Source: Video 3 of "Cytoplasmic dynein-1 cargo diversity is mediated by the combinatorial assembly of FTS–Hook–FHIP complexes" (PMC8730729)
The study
The authors ask how one microtubule motor, cytoplasmic dynein-1, can carry many different cargos in human cells. They study adaptor complexes made of FTS, a Hook protein and a FHIP protein, using proximity labelling, biochemistry, single-molecule assays and live-cell imaging.

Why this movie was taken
To look at one FHIP protein, FHIP1B, together with an endosome marker in a living cell. The cell is a human U2OS cell in which FHIP1B was knocked out and a tagged version, FHIP1B-TagRFP-T-V5, put back; it also expresses GFP-Rab5B, a marker of early endosomes. Left panel: FHIP1B (grey). Middle panel: Rab5B (grey). Right panel: merge, FHIP1B magenta and Rab5B green. The dashed line appears to mark the cell outline, as in the paper's related images. Spinning-disk confocal, single plane, both channels recorded simultaneously. The printed clock runs from 0 to 57 s; the methods give one image every 500 ms for 1 min, but the file holds about 58 distinct frames, so the step shown may be about 1 s. Scale bar 5 µm.

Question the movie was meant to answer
Where are FHIP1B and Rab5B in the cell relative to each other, and how do their signals behave over time?

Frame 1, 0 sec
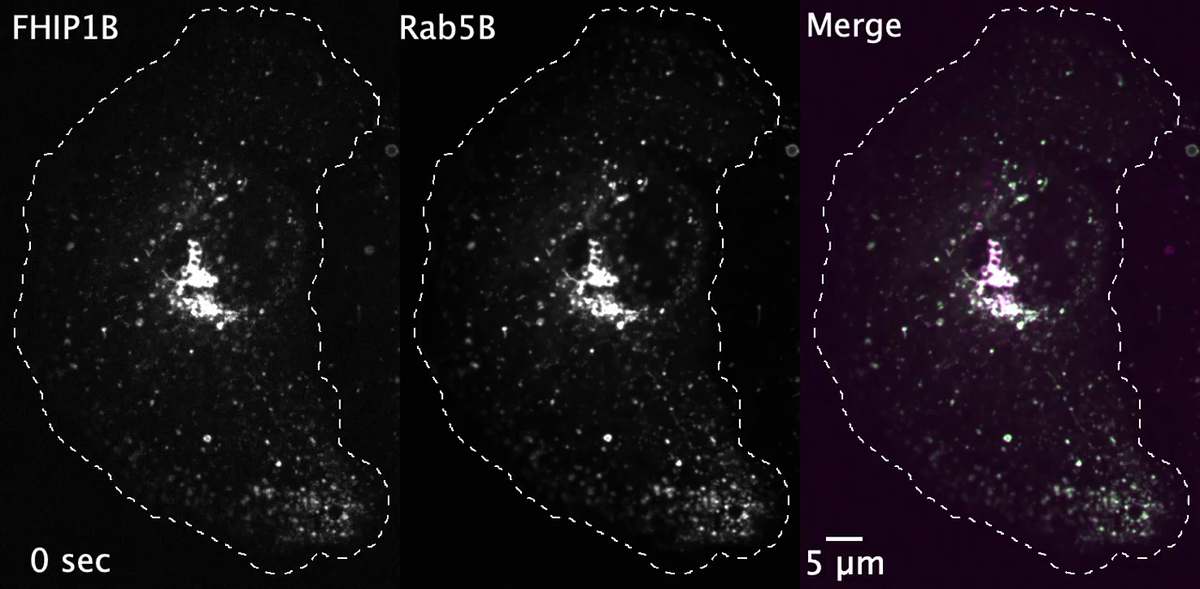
Early endosomes receive freshly internalised cargo, and Rab5 in its GTP-bound form marks their membrane. Dynein carries them along microtubules toward the minus ends, which in cells like U2OS mostly gather near the nucleus, while kinesins pull the other way. Dynein needs an adaptor to engage dynactin and a cargo; in the FTS–Hook–FHIP complex, Hook binds the motor machinery and FHIP is thought to choose the membrane. The movie asks whether FHIP1B sits on Rab5B endosomes and stays with them as they move.

At this moment FHIP1B is already on membranes, and its pattern nearly repeats Rab5B's: the same scattered puncta, the same larger vesicles whose hollow outlines place both proteins on the limiting membrane, and the same dense mass beside the dark, oval nucleus. That mass probably reflects endosomes gathered near the microtubule-organising centre, though no microtubules are labelled. Its upper part leans toward FHIP1B in the merge, so the ratio is not uniform, but signal there is too saturated to compare amounts. A second, looser population fills a peripheral lobe, so endosomes carrying FHIP1B are not all gathered at the centre. One still frame cannot show transport; shared movement would be stronger evidence that the two occupy the same carriers.

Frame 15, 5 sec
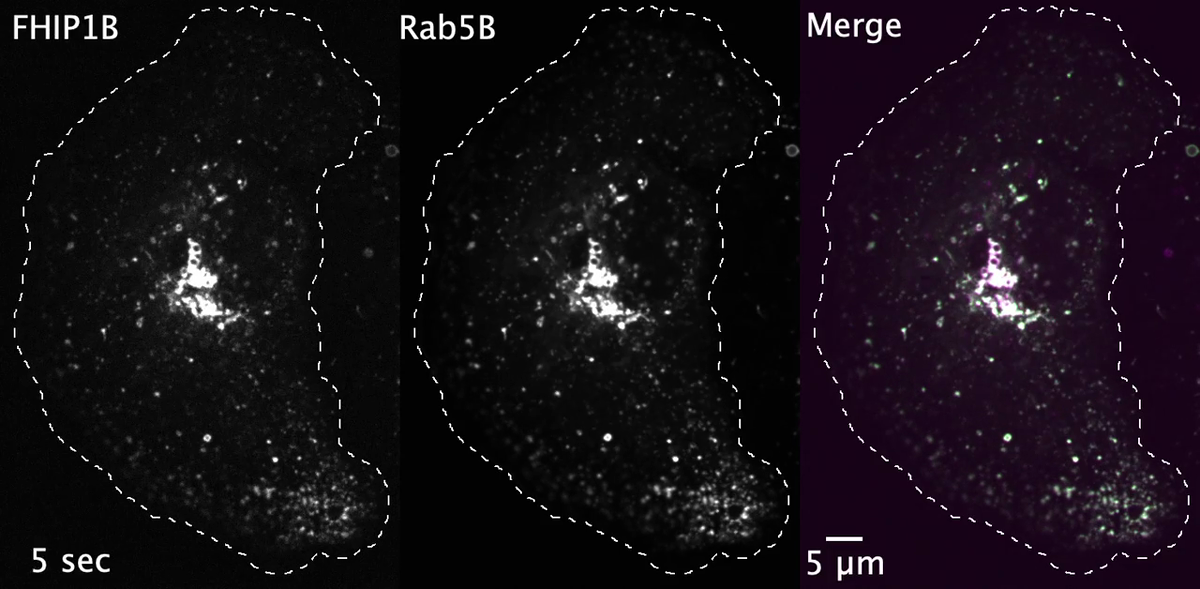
The endosomes split into a steady group and a restless one, and FHIP1B stays with Rab5B in both. The clearest early move is a bright punctum between the large hollow vesicle and the peripheral lobe: it edges about 0.7 µm toward the cell centre between 1 and 3 s, then parks, with both proteins on it throughout. Above the nucleus, another bright endosome begins to slide sideways. Meanwhile the large hollow vesicle and the column of ring-shaped vesicles atop the perinuclear mass barely move, while fainter puncta between the mass and the lobe, and on the mass's lower edge, rearrange in both channels. Most of those are too faint and crowded to follow one by one.

Some faint puncta briefly line up in loose rows running toward the lobe, probably along microtubules. Motor transport at about 1 µm/s, known from other work, could relocate a small endosome this quickly, but diffusion or leaving the focal plane could also contribute, and no net inward or outward flow is evident. The steady vesicles may be tethered, crowded, or held by opposing motors. The column still leans toward FHIP1B, though already less than at the start; FHIP1B on membrane does not by itself guarantee transport.

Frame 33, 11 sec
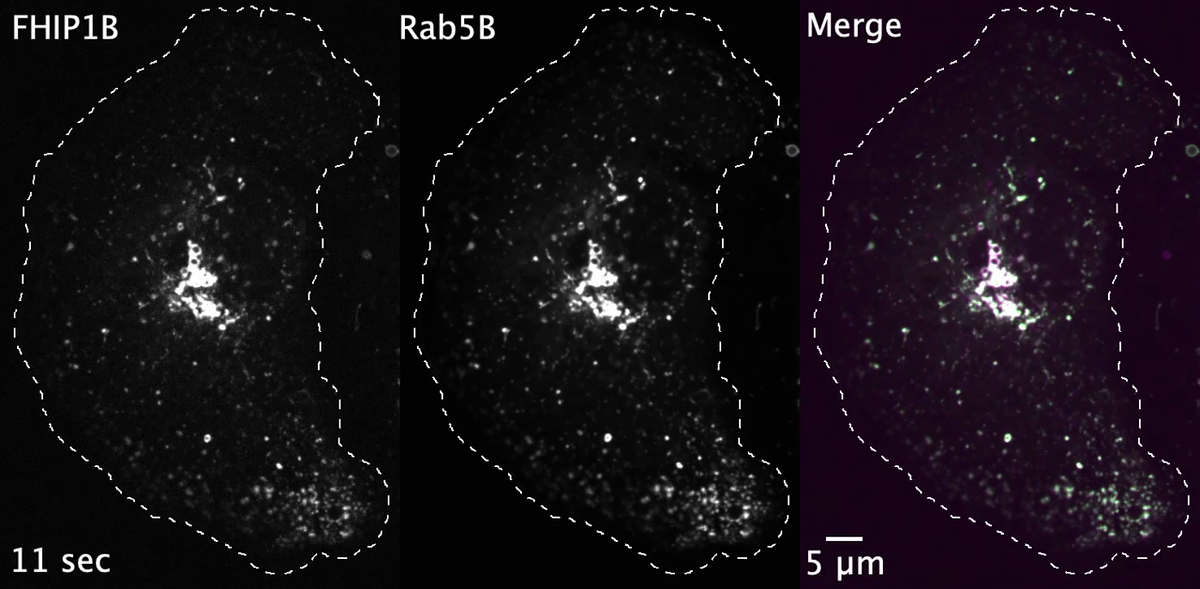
Small endosomes carrying both proteins now make directed outward moves. Just below the tail of the perinuclear mass, a dim punctum travels about 4 µm away from it between 4 and 11 s, at roughly 0.5–0.6 µm/s, in FHIP1B and Rab5B alike. The bright punctum between the large hollow vesicle and the peripheral lobe instead stays parked until about 9 s, stretches slightly, then shifts roughly 1 µm toward the lobe by 11 s, with both proteins ending at the same new position. Shared movement is better evidence for one carrier than static overlap. A pause followed by a directed step suggests a motor engaging a microtubule, though no track or motor is labelled. Both moves point away from the nucleus, so kinesin is the likelier driver, unless the local microtubules have mixed polarity. FHIP1B on an endosome therefore need not mean inward movement.

Beside the upper nucleus, separate puncta become a short strand in both channels, either endosomes lining up or a membrane tubule. The hollow vesicle and the perinuclear column remain nearly fixed.

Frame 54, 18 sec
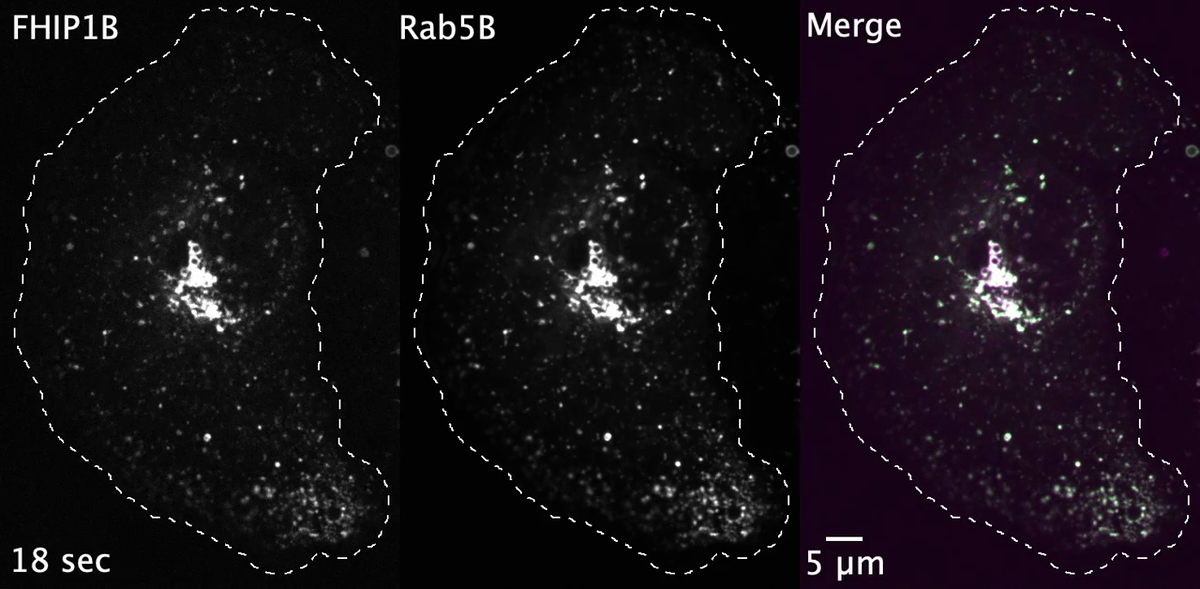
The endosome that ran toward the lobe overshoots a little and then turns around. It advances about another 0.5 µm outward by 13 s, stalls for a couple of seconds, and from about 15 s moves back roughly 0.8 µm, so by 18 s it lies slightly nearer the cell centre than at 11 s. FHIP1B remains on it along with Rab5B through advance, stall and turn, which suggests that neither stopping nor changing direction requires losing it. The outward motors may have detached or been overpowered by opposing ones.

A smaller double-positive endosome close by runs inward at the same time, about 2 µm between 11 and 14 s, then stops and stays put. Two neighbours moving in opposite directions at 11–13 s argues against flow of the surrounding cytoplasm and for separate motor-driven moves. In HeLa cells most Rab5 endosomes likewise move only short distances, switching between runs and rests [PMC3167862].

Beside the upper nucleus, the short strand resolves into separate puncta in both channels. This favours a temporary line of endosomes over a stable tubule, though a tubule could also have divided. The column and the large vesicle hold position, with no clear net flow toward the nucleus.

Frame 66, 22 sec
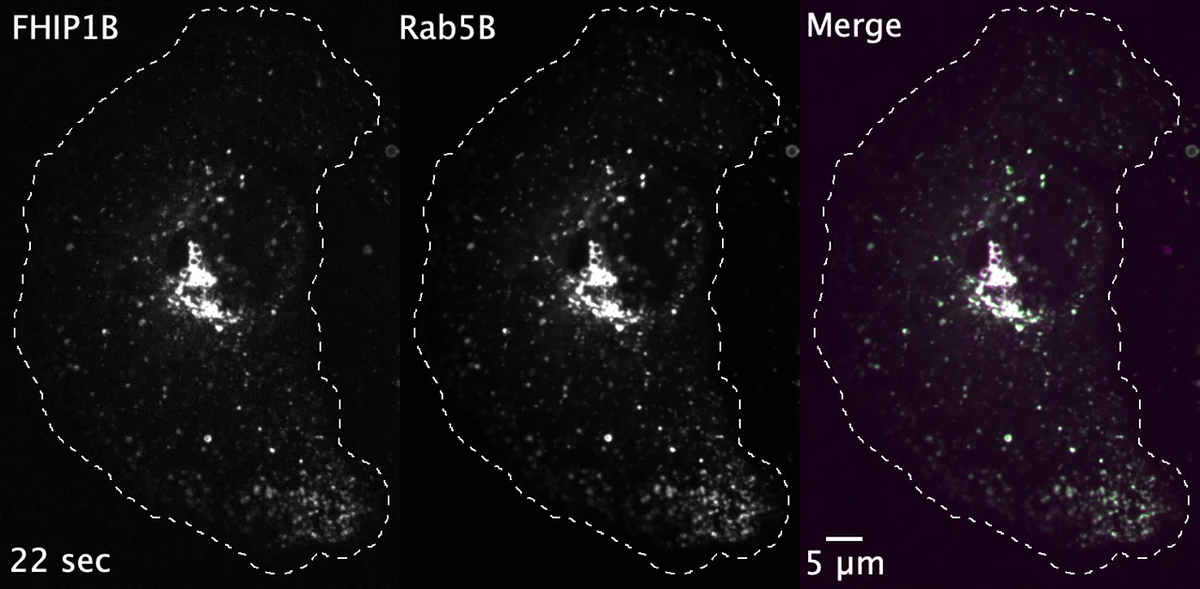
The endosome near the lobe, which had already begun to turn back, now runs toward the cell centre, still carrying both FHIP1B and Rab5B. It covers about 2 µm in these four seconds, at roughly 0.5–0.8 µm/s until 21 s, and then nearly stops. Its steady direction over consecutive seconds is hard to explain by diffusion, and its direction and speed fit dynein if the local microtubules point plus-end outward. Together with the earlier outward step, this suggests that one endosome can switch between opposing motors without losing FHIP1B, though neither motor is visible. That would fit in vitro work in which HOOK3, which FHIP1B and FTS link to its cargo, binds both dynein–dynactin and the kinesin KIF1C [PMC11996680].

Above the nucleus, a second bright endosome positive for both proteins also shifts inward, by about 1.6 µm. Several fainter ones below the perinuclear mass move inward too. Inward moves are somewhat commoner than outward ones here, but they involve a handful of endosomes among hundreds: the large vesicle and the perinuclear column remain in place, and small endosomes in the lobe only reshuffle.

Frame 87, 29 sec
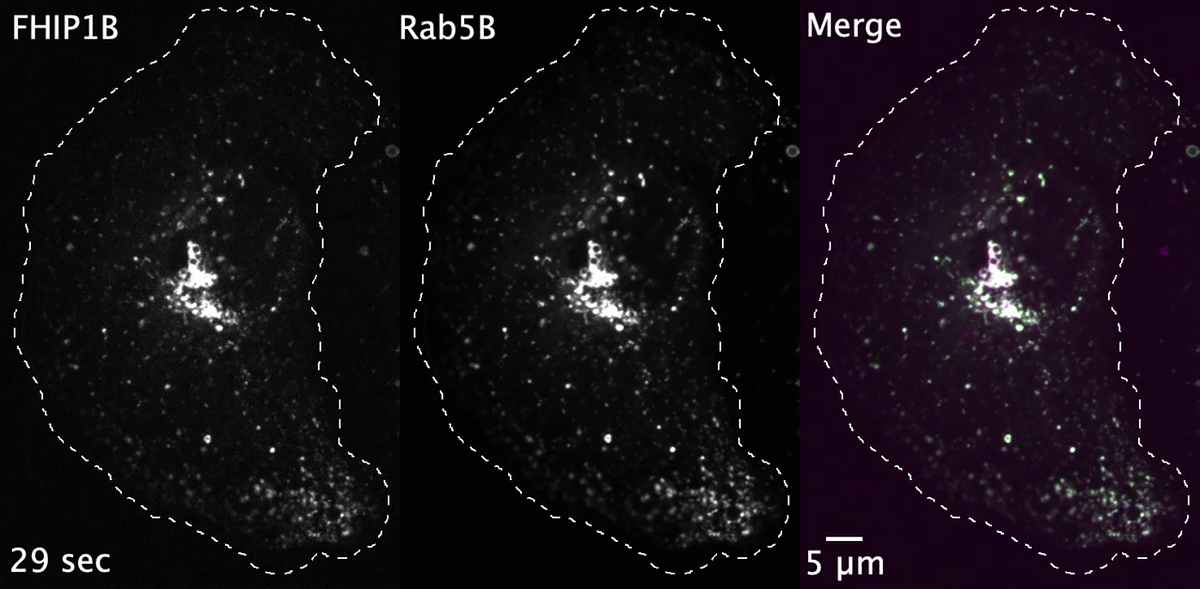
The endosomes move individually in both directions, while the two best-followed ones end their inward runs differently. The one between the large hollow vesicle and the lobe pauses, staying within about 0.4 µm with FHIP1B still on its Rab5B-positive membrane. The bright one above the nucleus turns round, moves back outward by more than 1 µm by 26 s and dims in both channels, probably leaving focus. Below the tail of the perinuclear mass, another double-positive endosome runs inward about 2.5 µm, at roughly 0.4–0.5 µm/s, and stops by 28 s, which fits dynein; it passes close to fainter neighbours, so its identity is less secure.

Beside the upper nucleus, two neighbouring endosomes close slightly, from about 1.2 to 1.05 µm between centres, and look like one bent shape by 29 s in both channels. They may be touching, since Rab5 and its effectors are known to tether early endosomes before fusion, but overlap near the resolution limit cannot show that their membranes have joined.

Over the far side of the nucleus, thin short streaks persist for several seconds and carry both proteins; they are probably tubular endosomes or small vesicles sharing a track. The ring-shaped column stays put, and no net direction emerges.

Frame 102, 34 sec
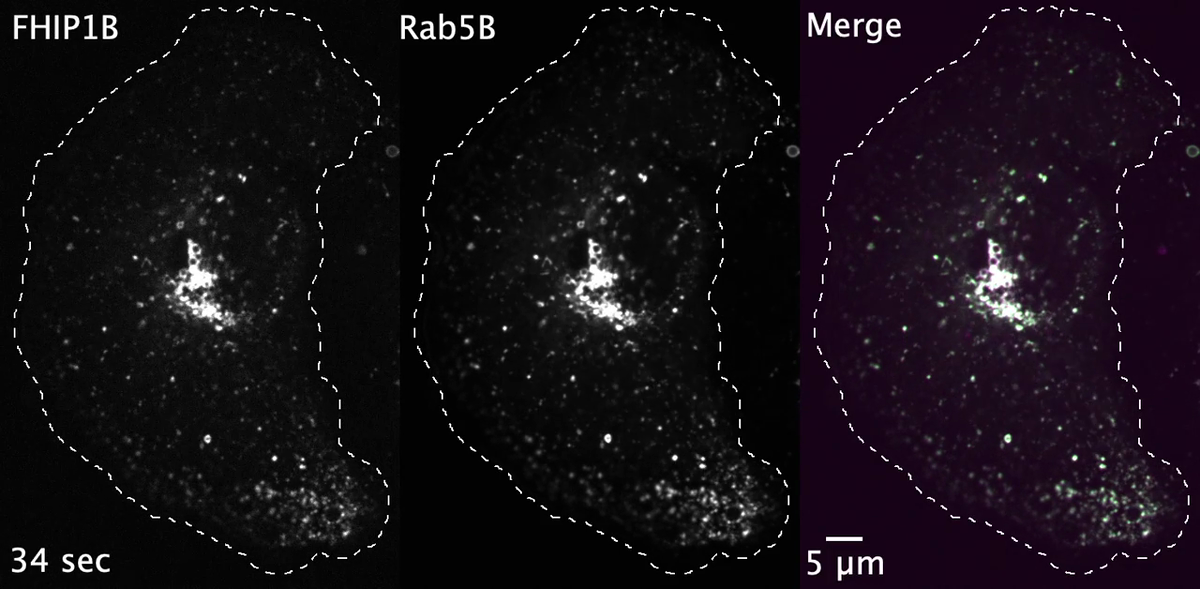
The endosome that reversed earlier moves outward again after its pause, still carrying both FHIP1B and Rab5B. Its short steps from second to second, with no equally bright neighbour, identify it as the same endosome, so it is shuttling back and forth rather than committing to one direction. It holds position until about 31 s, edges roughly 1 µm toward the lobe by 34 s, and slows. This is slower on average than its inward run; kinesin pulling against some resistance is a plausible cause, though a moving microtubule could also carry it.

At the lobe's near edge, one of two neighbouring endosomes brightens by more than half in both channels while the pair closes from about 1.5 to 1 µm. Parallel brightening suggests that it moved into focus rather than recruited one protein.

Beside the upper nucleus, the touching pair draws closer but still shows two lobes, so there is no evidence yet that their membranes fused.

The perinuclear column and hollow vesicle stay fixed, but the column's lean toward FHIP1B has almost gone: its Rab5B signal is steady while FHIP1B has faded, more than elsewhere in the cell. Bleaching of the red tag probably contributes; local loss of FHIP1B or a focus change cannot be excluded.

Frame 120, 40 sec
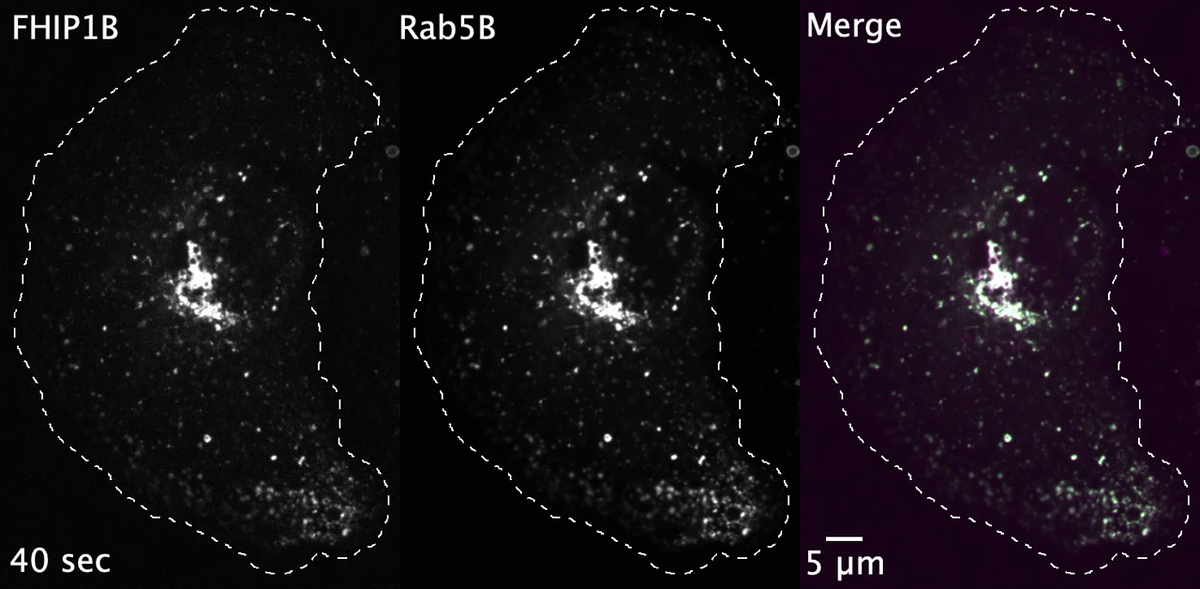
The endosomes spend this interval mostly in place. The one that last edged toward the lobe has stalled again, holding position for six seconds with FHIP1B and Rab5B both still on it. That repeats the pattern of short moves separated by pauses.

The clearest change is at the lobe's near edge, where the two close endosomes stay about 1 µm apart until 38 s, then tilt and close to about 0.6 µm by 40 s, forming a short, two-part body. FHIP1B and Rab5B follow the same rearrangement. Tethering or travel on one microtubule could bring them together, but fusion is not shown. Above the nucleus, the touching pair, closest at 35 s, looks more clearly divided by 40 s, which favours contact without fusion there.

In the central cytoplasm, one double-positive endosome becomes prominent while another fades, probably through focal drift rather than protein exchange. Endosomes in the perinuclear mass shift enough to open a gap, while the column and hollow vesicle stay fixed. There is still no net inward flow.

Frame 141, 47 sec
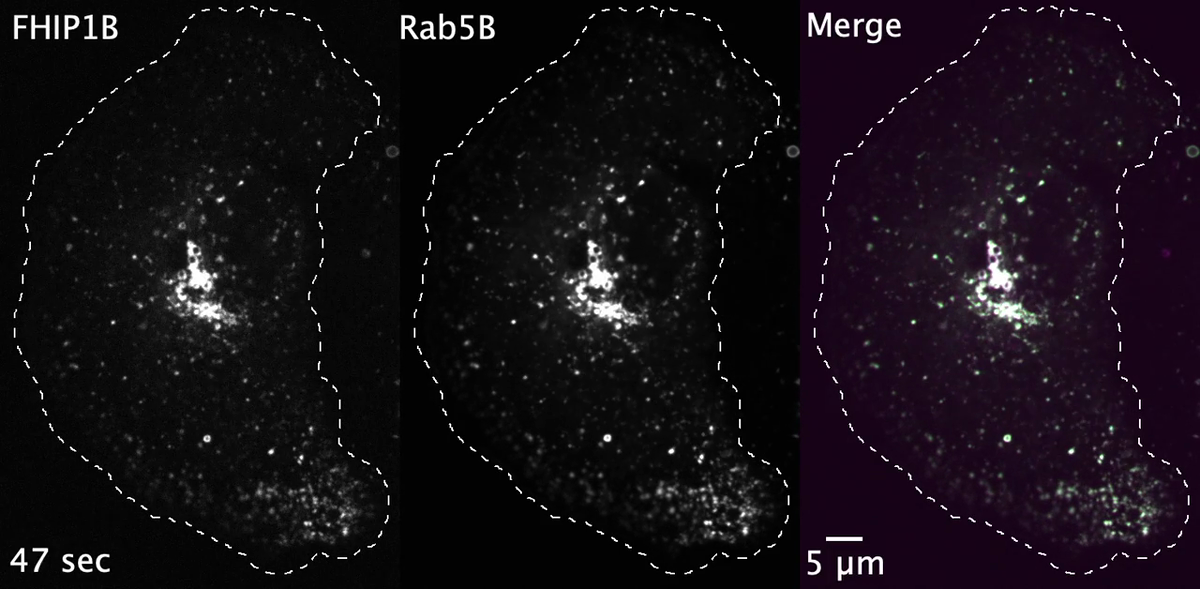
An endosome on the side of the cell away from the nucleus makes a short inward run, then parks with FHIP1B and Rab5B still together. It moves about 1.6 µm toward the perinuclear mass between 40 and 44 s, roughly 0.4 µm/s, and then holds position to 47 s. The direction and brief steady movement fit dynein, though the motor and track remain unseen. In the last second or two, the endosome near the lobe also edges back by about 0.7 µm, again without a long run.

Above the nucleus, the touching pair now separates, from about 0.8 to more than 1.5 µm, and one partner fades. That further favours contact without fusion. Below the tail of the perinuclear mass, a short double-positive streak lengthens into a beaded row by 45 s and starts to break up by 47 s, either endosomes along one microtubule or a thin tubule that divides.

A bright bead at the lower end of the arc beside the nucleus dims in both channels, probably through focal change, while the rest of the arc persists. The column and hollow vesicle stay fixed, so these inward moves remain individual, with no collective flow.

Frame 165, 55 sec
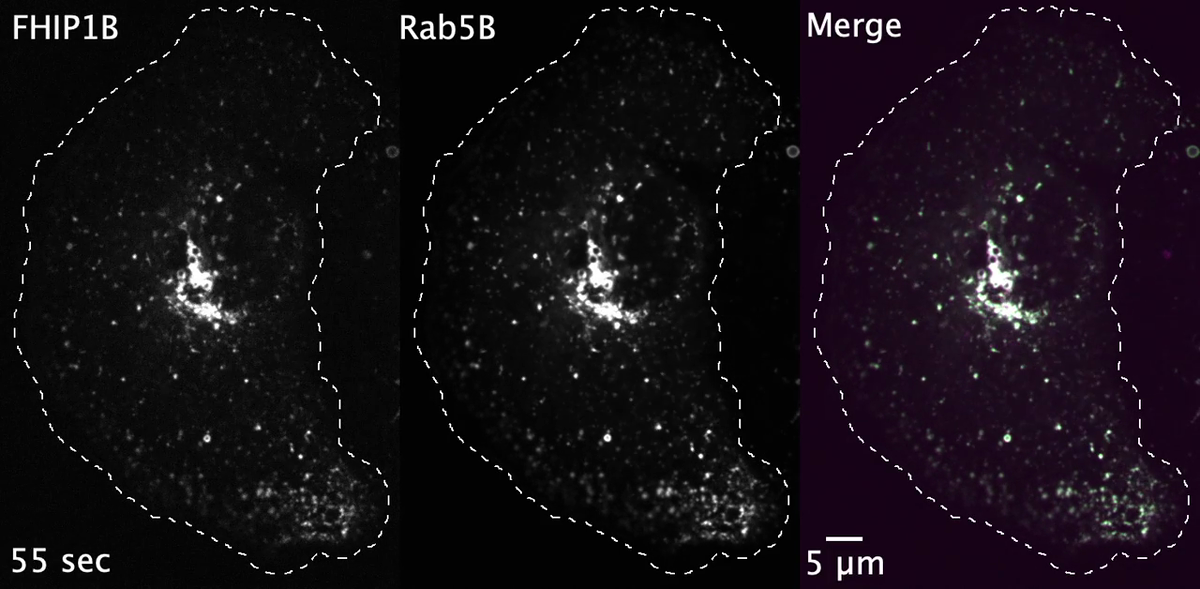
The shuttling endosome near the lobe now makes its longest run, so its small backward shift at 47 s came just before a real inward journey. It nearly pauses until about 49 s, then moves roughly 3.4 µm toward the cell centre by 55 s, at about 0.7 µm/s until 53 s and more slowly afterward. Both proteins end at the same new position, strong evidence that they ride one carrier. The sustained direction makes diffusion unlikely and fits dynein. It slows just as it meets the smaller double-positive endosome already parked there, so contact may act as an obstacle, though fewer engaged motors could also explain the slowing. It lengthens along its path at 50–52 s, from membrane stretch or motion blur.

At the lobe's near edge, the two close endosomes part: from 52 s one stays while the other runs inward, about 1.3 µm by 55 s, also with both proteins on it. Their long contact therefore did not end in complete fusion.

The nearby large hollow vesicle does not move, which argues against the whole cytoplasm carrying these endosomes inward. The perinuclear column also holds position, and other endosomes in the lobe reshuffle. FHIP1B thus accompanies inward transport but also stays on membranes that go nowhere; whether it is required cannot be judged here.

